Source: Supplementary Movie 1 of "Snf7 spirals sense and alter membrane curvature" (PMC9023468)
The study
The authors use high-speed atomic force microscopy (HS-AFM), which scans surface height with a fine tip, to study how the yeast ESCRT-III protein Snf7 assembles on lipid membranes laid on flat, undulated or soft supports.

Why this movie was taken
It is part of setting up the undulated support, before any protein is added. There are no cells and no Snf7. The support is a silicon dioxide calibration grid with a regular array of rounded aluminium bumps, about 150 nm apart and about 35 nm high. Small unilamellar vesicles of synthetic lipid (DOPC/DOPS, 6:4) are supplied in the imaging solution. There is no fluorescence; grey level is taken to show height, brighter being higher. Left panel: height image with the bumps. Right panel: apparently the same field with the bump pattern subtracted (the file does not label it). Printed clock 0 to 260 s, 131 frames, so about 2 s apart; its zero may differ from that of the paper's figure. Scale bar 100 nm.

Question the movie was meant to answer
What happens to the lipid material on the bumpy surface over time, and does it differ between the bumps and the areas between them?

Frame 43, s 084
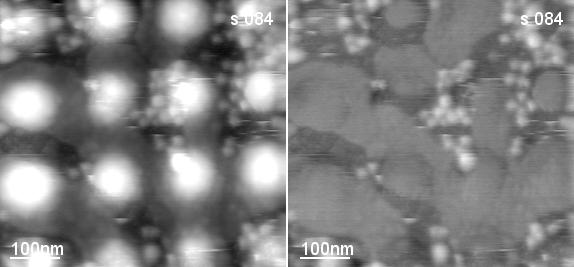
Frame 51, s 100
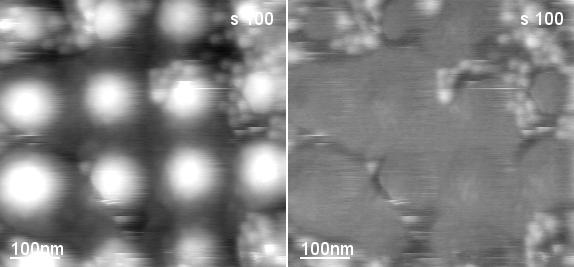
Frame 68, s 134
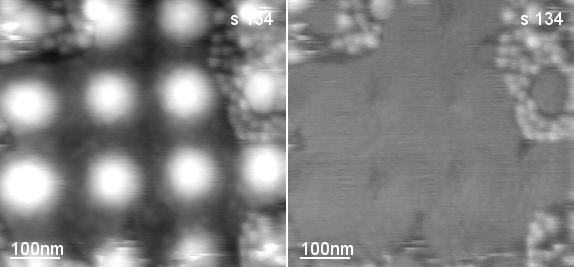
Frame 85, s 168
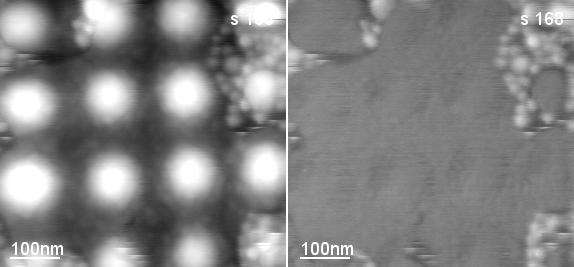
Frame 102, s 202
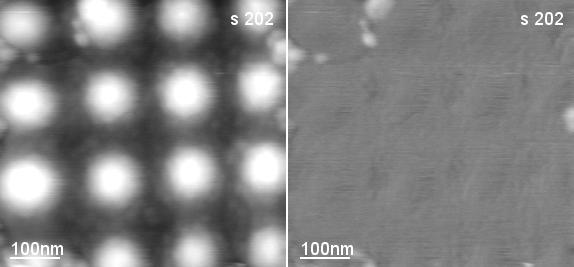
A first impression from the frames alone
The most densely packed vesicles are among the last to rupture, then go in bursts. Seen: by about 110-126 s small vesicles of similar size are nearly close-packed around the fourth bumps, touching the finished sheet, yet change little for tens of seconds. The bottom cluster then mostly disappears at 168-174 s and the other at about 192-202 s. Sparse or isolated vesicles elsewhere became patches much earlier. Known: in the common critical-coverage picture, crowding of adsorbed vesicles helps trigger rupture, and patch edges also promote it. Inference: here close packing seems to delay rupture, perhaps by limiting flattening or by selecting the small, stiff vesicles, until one event sets off others.

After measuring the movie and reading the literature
Clustered lipid vesicles last slightly longer, then burst together
In one movie, tightly grouped lipid vesicles tended to survive a little longer than lone ones and then ruptured in batches (5 of 6 clusters), but equally packed clusters also burst early, so it is untested whether crowding itself protects them.

Small lipid vesicles settle on a bumpy support, break open and merge into a bilayer. The first reader proposed that the most crowded vesicles are protected from rupture until they go in bursts. This cannot be tested causally here: one field, no force record, no size-selected vesicles, and no second movie that resolves such clusters.

The bursts are real. In 5 of 6 clusters, 52-86% of vesicle area disappears within two frames at some point between 60 and 196 s; the sixth, at top left, fades gradually and outlasts the two named clusters. Raw images show the same losses. Neighbouring vesicles end within two frames of each other in 35% of 192 pairs, against 11% when times are shuffled.

The crowding claim has mixed evidence. For it, vesicles with no neighbour rupture at 6.9% per frame and those with three or more at 0.8%, over 68 ruptures that became bilayer. The trend survives adjustment for height, distance to the sheet, bare ground and time, and appears in the 22 ruptures that open a burst. Against it, the count is partly circular: in a burst, the last vesicle has already lost its neighbours. Counting 8-16 frames earlier cuts the effect from -0.68 to about -0.2 per neighbour, with confidence limits at or near zero, and only 1 of 9 landmark frames gives a significant correlation.

Clusters tell the same story. Before frame 45 the eventual survivors were sparser than a cluster that cleared by frame 55; at frame 52 the three were equally packed. Two others peaked at local densities at least as high and burst at 60-84 s, though large blobs inflate those values. The survivors did hold tight packing for longest, which fits protection and also fits simply being last on shrinking bare ground. Most of their tracked members appear after frame 40, but some are re-detections and three are old.

I infer that cooperative, edge-promoted rupture, with clusters firing at scattered times, explains most of this. Some protection by neighbours remains possible. Size selection by height gets no support. Tip force is unresolved: the authors lowered the set point to press on vesicles, and the lack of a noise change at the bursts is a weak check.

The source paper shows the sequence without analysing clusters. Cooperative edge-driven rupture and pinned edges are known. What remains is a cluster-level timing record and a weak, confounded neighbour association in one movie.

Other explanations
(a) Neighbours genuinely delay rupture (about 25%). For: hazard gradient, first-in-burst ruptures, survival after adjustment for sheet distance. Against: strong loss with lag; landmark correlations near zero; packed clusters that went early.
(b) Lone vesicles are less firmly held or lost by tracking. For: 15 of 110 track ends left bare ground and 26 stayed bright (track errors). Against: the gradient is also present in the 69 that became bilayer.
(c) Small stiff survivors (about 15% as a contributor). Against: median grey height 164 (n=65, lost before frame 61) vs 166 (n=9) at frame 30; 165 (48) vs 172 (13) at frame 41; the longest C6 tracks are bright, 192-204. Height is only a proxy.
(d) Tip force (about 30% as a contributor). For: Methods say the set point was lowered to press vesicles and raise coverage. Against: no jump in noise or streaks at the bursts, and C1 stays while C2 goes. A weak test; not excluded.
(e) Field position: C1, C2 and C6 lie at field edges; correlation of distance-to-edge with life changes sign, -0.28 at frame 34, +0.52 at frame 67. Unsettled.
(f) Sweeping by the sheet: 21 long-lived tracks move no more than about 4 px between frames 50 and 80, though one moves 6 px within that span. Short tracks are not covered, and a chain between bumps 3 and 4 appears to shorten towards C1 in frames 50-56. Not excluded for those.
(g) Subtraction artefact: excluded, bursts are in the raw panel.

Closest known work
PMC2680641 (opened) is nearest: liposomes on SiO2; critical coverage, then edge-induced self-promoting rupture; stable, apparently pinned edges in AFM. Same: cooperative rupture and stalled edges. Differs: no cluster time-lapse or neighbour-number survival.
PMC11869362 (opened): lateral vesicle interactions trigger collapse, patches appear randomly, fronts grow. Differs: optical, nanowires or planar silica.
PMC5521307 (opened): sonicated vesicles rupture after a critical load and unruptured vesicles can remain as defects; bulk QCM-D, end-point AFM.
The Richter/Brisson and Reviakine/Brisson AFM studies cited there were not retrieved and not read; they may already show it.
Left as new: timing of rupture cluster by cluster on bumps, and a weak, confounded link between neighbour number and survival.

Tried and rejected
My first report called the packing idea unsupported; a hazard test then went against that, so the verdict is narrowed. Earlier blob correlations: neighbours within 15 px vs life positive in 12 of 15 frames, but mostly weak. Tracking-free density vs life is -0.38 at frame 29, +0.53 at frame 51, positive in 6 of 9 frames. Bump height as predictor: +0.05 to -0.30. Size by height: no support. A check failed on syntax and was rerun as a check.

